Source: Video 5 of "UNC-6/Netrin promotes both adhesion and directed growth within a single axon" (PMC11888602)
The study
The authors film single neurons sending out their axons in living, levamisole-anaesthetised L2 larvae, and compare wild-type worms with mutants in guidance genes. The axon of the PDE neuron normally grows from the cell body to the ventral nerve cord, crossing the level of the ventral sublateral nerve cord on the way.

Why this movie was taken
It shows a madd-2(ok2226) null mutant. MADD-2 (Trim9/Trim67) is an E3 ubiquitin ligase linked to Netrin signalling. A membrane marker (Plin-32::mCherry-PH, shown in grey) labels PDE; in the paper's images with this marker, the PVD neuron and the PDE sheath and socket glia are also visible. Single panel, spinning-disk confocal, one image every 3 min for up to 4 h; the printed clock runs from 0 to 222 min. Scale bar 5 µm. The paper does not explain the red circle; it may be a tracking mark on the axon tip. Neither nerve cord is labelled in the frames.

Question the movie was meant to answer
How does the PDE axon leave the cell body, grow and branch over time when MADD-2 is missing?

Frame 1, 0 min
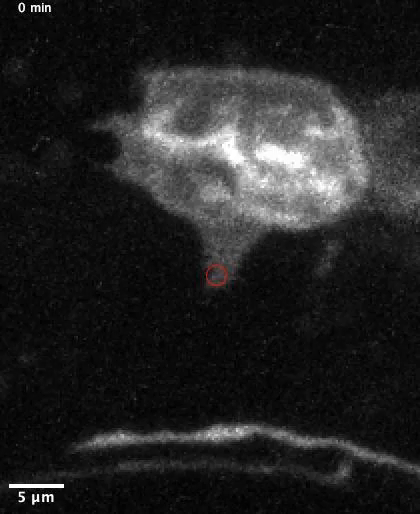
PDE is a dopaminergic mechanosensory neuron of the posterior deirid, born after hatching alongside PVD and the PDE sheath and socket glia. Its axon normally leaves the ventral side of the soma and crosses the body wall to the ventral nerve cord. In other work, ventral cells secrete UNC-6/Netrin, and its receptor UNC-40/DCC polarises the actin-driven outgrowth of PDE and similar axons. MADD-2 is thought to act with UNC-40 to focus that response. The null mutant asks whether, without it, the axon still emerges ventrally, stays a single directed process and branches properly.

The plasma-membrane marker outlines a compact group of touching cells, brightest at internal seams where neighbouring membranes probably lie back to back or fold; individual cells cannot be assigned with certainty. Outgrowth has already begun: a broad protrusion tapers from the ventral face to a blunt tip about 5 µm out, where the circle sits. It is probably PDE's nascent axon, still with no shaft distinct from its growing end. A fainter spur below the other end of the cluster could be a PVD process. About 13 µm beyond the tip, two labelled processes run lengthwise, perhaps neurites near a nerve cord. The initial ventral bias therefore appears present without MADD-2.

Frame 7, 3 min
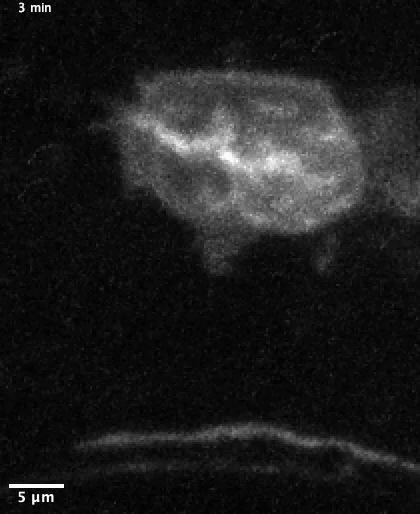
PDE's presumed nascent axon makes no net advance in these three minutes. It stays a short, blunt stub on the ventral face of the cell group, with its end level with, or up to about 1 µm short of, its earlier position, and its base looks less broad. Growing tips commonly pause or pull back as actin assembly at the membrane is offset by rearward actin flow. However, the internal seams and the lengthwise processes dim at the same time, so a small focus shift could account for much of this apparent retraction.

A barely detectable thread below the stub might be a filopodium probing ventrally, but it is close to background. The second ventral spur persists at similar length, which makes it more likely to be a real process, though its cell of origin remains uncertain. Neither process has branched, so this interval does not yet reveal an effect of losing MADD-2.

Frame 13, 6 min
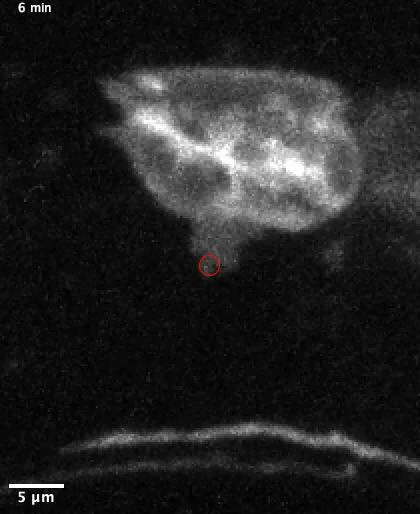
PDE's presumed axon widens without lengthening: its outer part spreads from roughly 3 to 4 µm across while its end stays about 5 µm from the cell group. The broad, blunt tip suggests membrane protrusion spread across a wide front, as in a lamellipodium-like growth cone, rather than concentrated at one point. This breadth is not a sign of losing MADD-2: in the study's wild-type movie, the newly emerging axon is at least as wide, about 6-7 µm near its base within minutes of appearing. A wide, ragged front is probably how PDE normally begins to grow.

The internal seams and lengthwise processes brighten again together, which supports a focus change behind the earlier dimming and makes true retraction at 3 min less likely; some of the widening may share this cause. The possible ventral filopodium is no longer detectable, so it was either short-lived or noise. The second ventral spur is fainter and more diffuse, while short spikes stand out at the opposite end of the cluster, their cell of origin unclear. No branch has formed.

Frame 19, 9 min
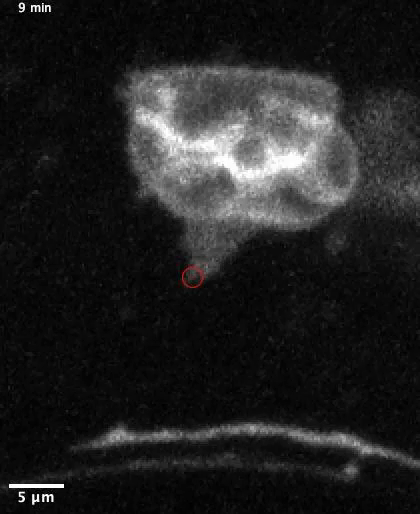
PDE's presumed axon shifts from spreading to tapering: the broad front seen at 6 min narrows toward a tip that lies about 1 µm farther ventrally and about 1.5 µm to the side away from the second spur. The cell group and lengthwise processes do not move with it, so this is probably real reshaping. Actin-driven protrusion is probably winning on one side of the front while the other side withdraws, though membrane markers cannot show actin. Without MADD-2, the growing end can therefore still narrow again, so the earlier broadening was not a fixed defect. A single oblique step is not yet misguidance.

The internal seam now bows around a rounded profile about 3 µm wide, either because the cells shifted or because a different optical section is in view. The opposite-end spikes have largely disappeared, so they were short-lived or left focus. The second spur appears as an isolated spot, weakening the case for a continuous process. The axon remains unbranched.

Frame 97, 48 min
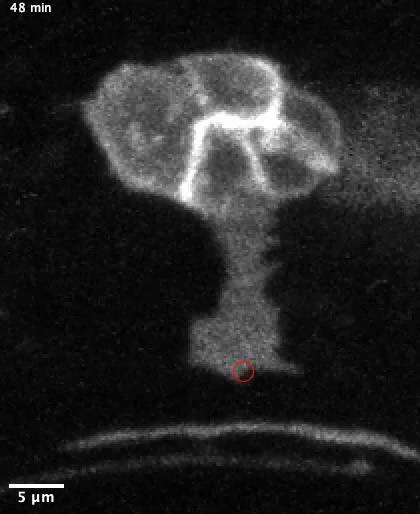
PDE has shifted from probing to rapid growth and then to spreading. Until about 24 min its axon made no net gain: it drew back about 2 µm at 12 min and later put out slender filopodia that vanished within minutes. It then advanced about 6.5 µm between 27 and 39 min, roughly 0.5 µm per min. Since 39 min the end has gained only about 1 µm while widening to about 8 µm, about 9 µm short of the farther lengthwise process. In the study's wild-type movie, PDE also stops and spreads about 8 µm above the labelled ventral process, so this is probably the level of the unlabelled ventral sublateral cord. Rapid growth to this level, pausing and spreading therefore do not require MADD-2. No side projection has yet become a branch.

The axon is continuous with the middle ventral cell, which is therefore probably PDE. The second spur is gone. Above PDE, one large rounded profile became lobed at 42 min and two profiles by 45 min, raising the visible cells from about four to five. A neighbouring precursor probably divided, although cell movement or a focus change remains possible.

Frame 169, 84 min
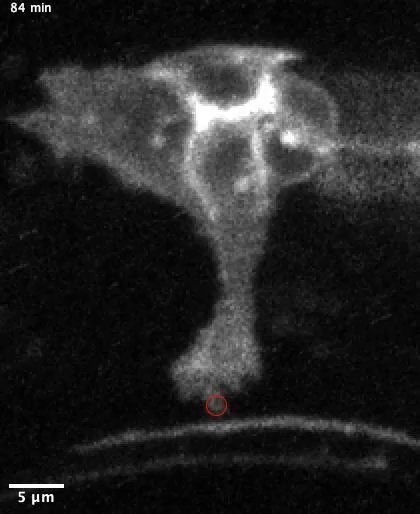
PDE's growth cone stays at the probable sublateral level, spreading without forming lasting arms. Its front peaked at about 11 µm across near 54 min and is now about 9 µm wide and ruffled, with a blunt lower edge. In the study's wild-type movie, PDE reaches about 14 µm at this level within 15 min, as long thin arms drawn out in both directions that then persist. Without MADD-2, spreading thus starts but has not been consolidated, although one animal of each genotype cannot prove a defect. Drosophila photoreceptors lacking Trim9 also expand their tips and then often collapse them, suggesting weak consolidation of Netrin-dependent adhesion (PMC5108592).

The end still gained about 3 µm in 36 min, nearly all before 75 min. Its tip then came within about 1 µm of the nearer lengthwise process and pulled back to about 2 µm, so any contact seems brief or absent. The trailing part thinned to about 3-4 µm, so shaft and growth cone are becoming distinct.

One of the two new cells spreads about 7 µm lengthwise and ends in a point, while the one above PDE flattens and draws out a dorsal tip. Their divergent behaviour supports an unequal division, perhaps one yielding PVD. A bright strand beyond the cluster's other end lies in a hazy, weakly labelled band present from the start, so it need not be a neurite.

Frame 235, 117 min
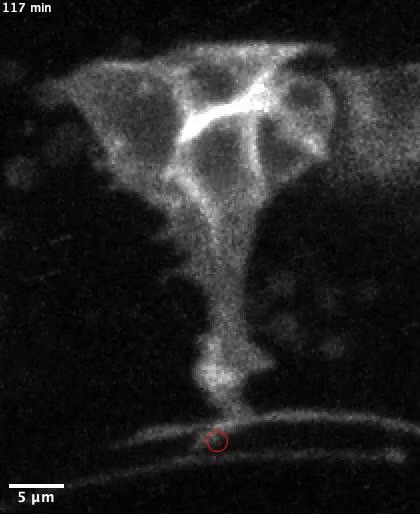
PDE's axon has reached the nearer lengthwise process and sent a thin tip past it, gaining roughly 3 µm in 33 min. The overlap begins near 96 min and lasts, unlike the brief approach before 84 min, and by 105 min a faint projection lies beyond the process; a single view cannot prove membrane contact. The leading part is now about 3 µm wide. A swelling about 7 µm wide, with side lobes, remains some 4-5 µm behind, at the level where the growth cone paused. Its failure to move suggests membrane still held at the probable sublateral cord while one protrusion advances from it. Losing MADD-2 therefore does not abolish focused ventral advance, as wild-type PDE also leaves that level by a single outgrowth, but there from between two long arms. Here no lobe is a lasting branch.

The nearer process's free end drew back about 4-5 µm between 84 and 90 min, before PDE crossed it, though a focus change could contribute. PDE's spreading neighbour has withdrawn its lengthwise point by about 5 µm. Since 108 min, a ragged, spiky edge has descended along PDE's shaft, and a bright seam separates the two cells above. This may be PVD's axon following PDE, although a glial extension or PDE's own filopodia remain possible.

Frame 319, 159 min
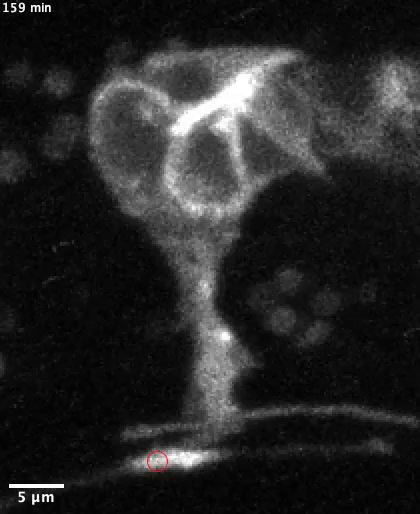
PDE's axon has reached the farther lengthwise process, probably part of the ventral cord, and turned to grow along it. By 129 min its tip had crossed the gap and formed a bright spot on that process, about 90 min after the growth cone stalled higher up. The spot stayed compact for some 20 min, widened into a spindle by 150 min, and its leading end then advanced about 2.5-3 µm in 9 min, almost entirely to one side, leaving a swelling about 8 µm long. Its brightness probably reflects membrane packed into a compact growth cone, plus overlap with the existing neurite. Without MADD-2 the axon can therefore still reach this track, stay on it and grow along it, with no clear opposite branch yet. The shaft now reaches the nearer process 3-4 µm wide, but keeps a pointed side lobe where the growth cone had paused, and no sublateral arm has grown from it.

PDE's lengthwise neighbour loses its point and rounds up after 150 min, and the ragged edge along the shaft is gone, weakening the idea of a following PVD axon. The middle cell now shows a closed ventral outline, so its assignment as PDE is less secure, unless this optical section misses the axon's origin.

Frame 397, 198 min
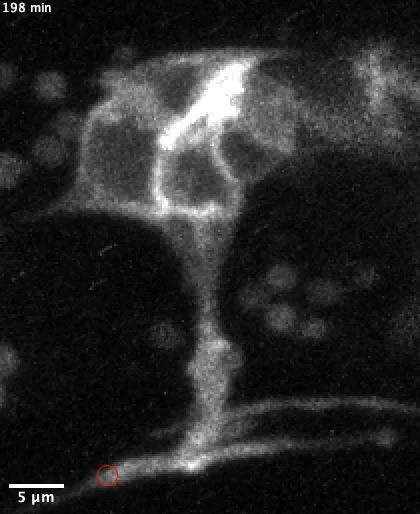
PDE's axon now appears to have branched at the farther lengthwise process, giving a T-shape with two unequal arms. The shaft joins that track directly. The established arm's tip advanced about 4 µm between 159 and 168 min as its compact swelling drew out into a slimmer process, and has gained only about 1 µm more since. By about 174 min the opposite side of the junction had also brightened, reaching 7-9 µm by 180 min. This is probably a second arm growing along an existing neurite, though a change of focus on that neurite could mimic one. In wild-type worms, PDE's axon bifurcates in the ventral cord and extends both anteriorly and posteriorly (PMC3680500), so MADD-2 loss probably does not prevent branching here. The two arms appeared within about 15 min of each other's main growth, after a long absence of arms at the probable sublateral level. Branching therefore seems to depend on the track the axon meets.

The shaft has narrowed to about 2 µm above a swelling that still bears a side lobe where the growth cone paused, suggesting incomplete consolidation. The shaft's base now centres beneath the middle cell, strengthening its assignment as PDE. From about 180 min a neighbour sends out a thin lengthwise process, possibly an early PVD dendrite; the similarly placed cell does so in the wild-type movie.

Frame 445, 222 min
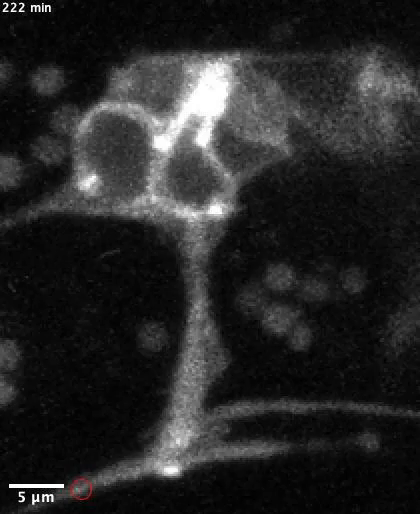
PDE's axon is now consolidating more than extending. The marked tip shifts about 2.5 µm, but the junction and the bead at the far end of the opposite arm move about 2 µm the same way, so real growth is only about 0.5-1 µm. The opposite arm does not clearly lengthen either: it dims near 204-210 min and returns by 219 min. It persists, but PDE membrane laid over an older neurite remains possible, so the branch is still probable rather than proven. The shaft loses its round swelling and funnel-shaped base, becoming a smoother process with one small lobe. The growth cone's long-lived swelling above the cord has thus been absorbed without leaving arms there, whereas in the study's wild-type movie PDE keeps both arms at the corresponding level while its tip grows on to the ventral process. Without MADD-2, this axon therefore completes its ventral route but lacks that intermediate branch, probably because spreading there was not consolidated; a single animal cannot exclude chance.

By 213 min the middle cell tapers dorsally between two bright prongs, which become clearer by 222 min. This may be PDE's short dendrite with its sheath and socket glia, supporting its identity. The lengthwise neighbour rounds and its thin process reaches farther, as a growing PVD dendrite might.

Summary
PDE sends its axon ventrally by extending membrane at a growing tip, a process that UNC-6/Netrin and UNC-40/DCC orient in other work. In this *madd-2* null, a single ventral protrusion was already present at 0 min. It changed shape without net gain until about 24 min, then advanced about 6.5 µm between 27 and 39 min. It stopped about 9 µm short of the farther lengthwise process, probably at the unlabelled ventral sublateral cord, and spread to about 11 µm by 54 min without forming lasting arms. A single protrusion then moved on from this swelling, meeting the nearer process from about 96 min and reaching the farther process, probably part of the ventral cord, by 129 min. There the tip became compact and bright and turned along that track (150-168 min). A second, opposite arm probably appeared by about 174 min. By 222 min the shaft was narrower and smoother, and extension had nearly stopped. Meanwhile a neighbouring precursor probably divided (42-45 min), PDE's neighbours changed shape, one sent out a lengthwise process, and membrane dorsal to PDE condensed into bright prongs.

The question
The movie answers this partly. PDE's axon keeps its ventral bias without MADD-2 and follows a largely direct route (39, 84, 159 min), although its first emergence preceded filming. A broad, ruffled front is not itself a defect: wild-type PDE in the study's control movie is at least as broad. The clearest difference lies midway. Wild-type PDE spreads there into two thin arms spanning about 14 µm, keeps them, and about an hour after arriving reaches the labelled ventral process. The mutant growth cone spreads less, makes no lasting arm, and is finally absorbed into the shaft, while taking about 90 min to move on. At the farther track the axon still turns and probably forms a T (174-222 min), although the existing neurite there obscures both arms. One animal per genotype and unlabelled cords prevent firm conclusions about frequency or delay.

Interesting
1. The growth cone widens at the probable sublateral level (54 min) but its arms never consolidate, whereas it later holds and extends along the farther neurite (150-174 min). MADD-2 may stabilise Netrin-dependent adhesion at the first cord, with other contacts sufficing at the second. In flies, growth cones lacking Trim9 reach their target and expand, then often collapse (PMC5108592). The shape difference is clear here, its cause a guess. Labelling the sublateral cord and imaging UNC-40 and actin in many wild-type and mutant animals would test this.

2. The nearer lengthwise process's free end draws back about 4-5 µm between 84 and 90 min, before PDE crosses it. A short segment remains beyond the axon at 159 min, then fades by 222 min. The neurite may retract independently of PDE or be displaced later by it. Confidence is moderate for the first withdrawal and low for the later loss, because focus or overlap could hide it. Labelling it separately in full z-stacks, with and without PDE, would tell.

3. The bright membrane above PDE condenses from a broad seam (84 min) into two prongs (222 min). Sheath and socket glia may be wrapping PDE's forming dendrite while its axon grows. Confidence is moderate for the rearrangement, low for identity. Cell-specific glial and dopaminergic markers would test it.

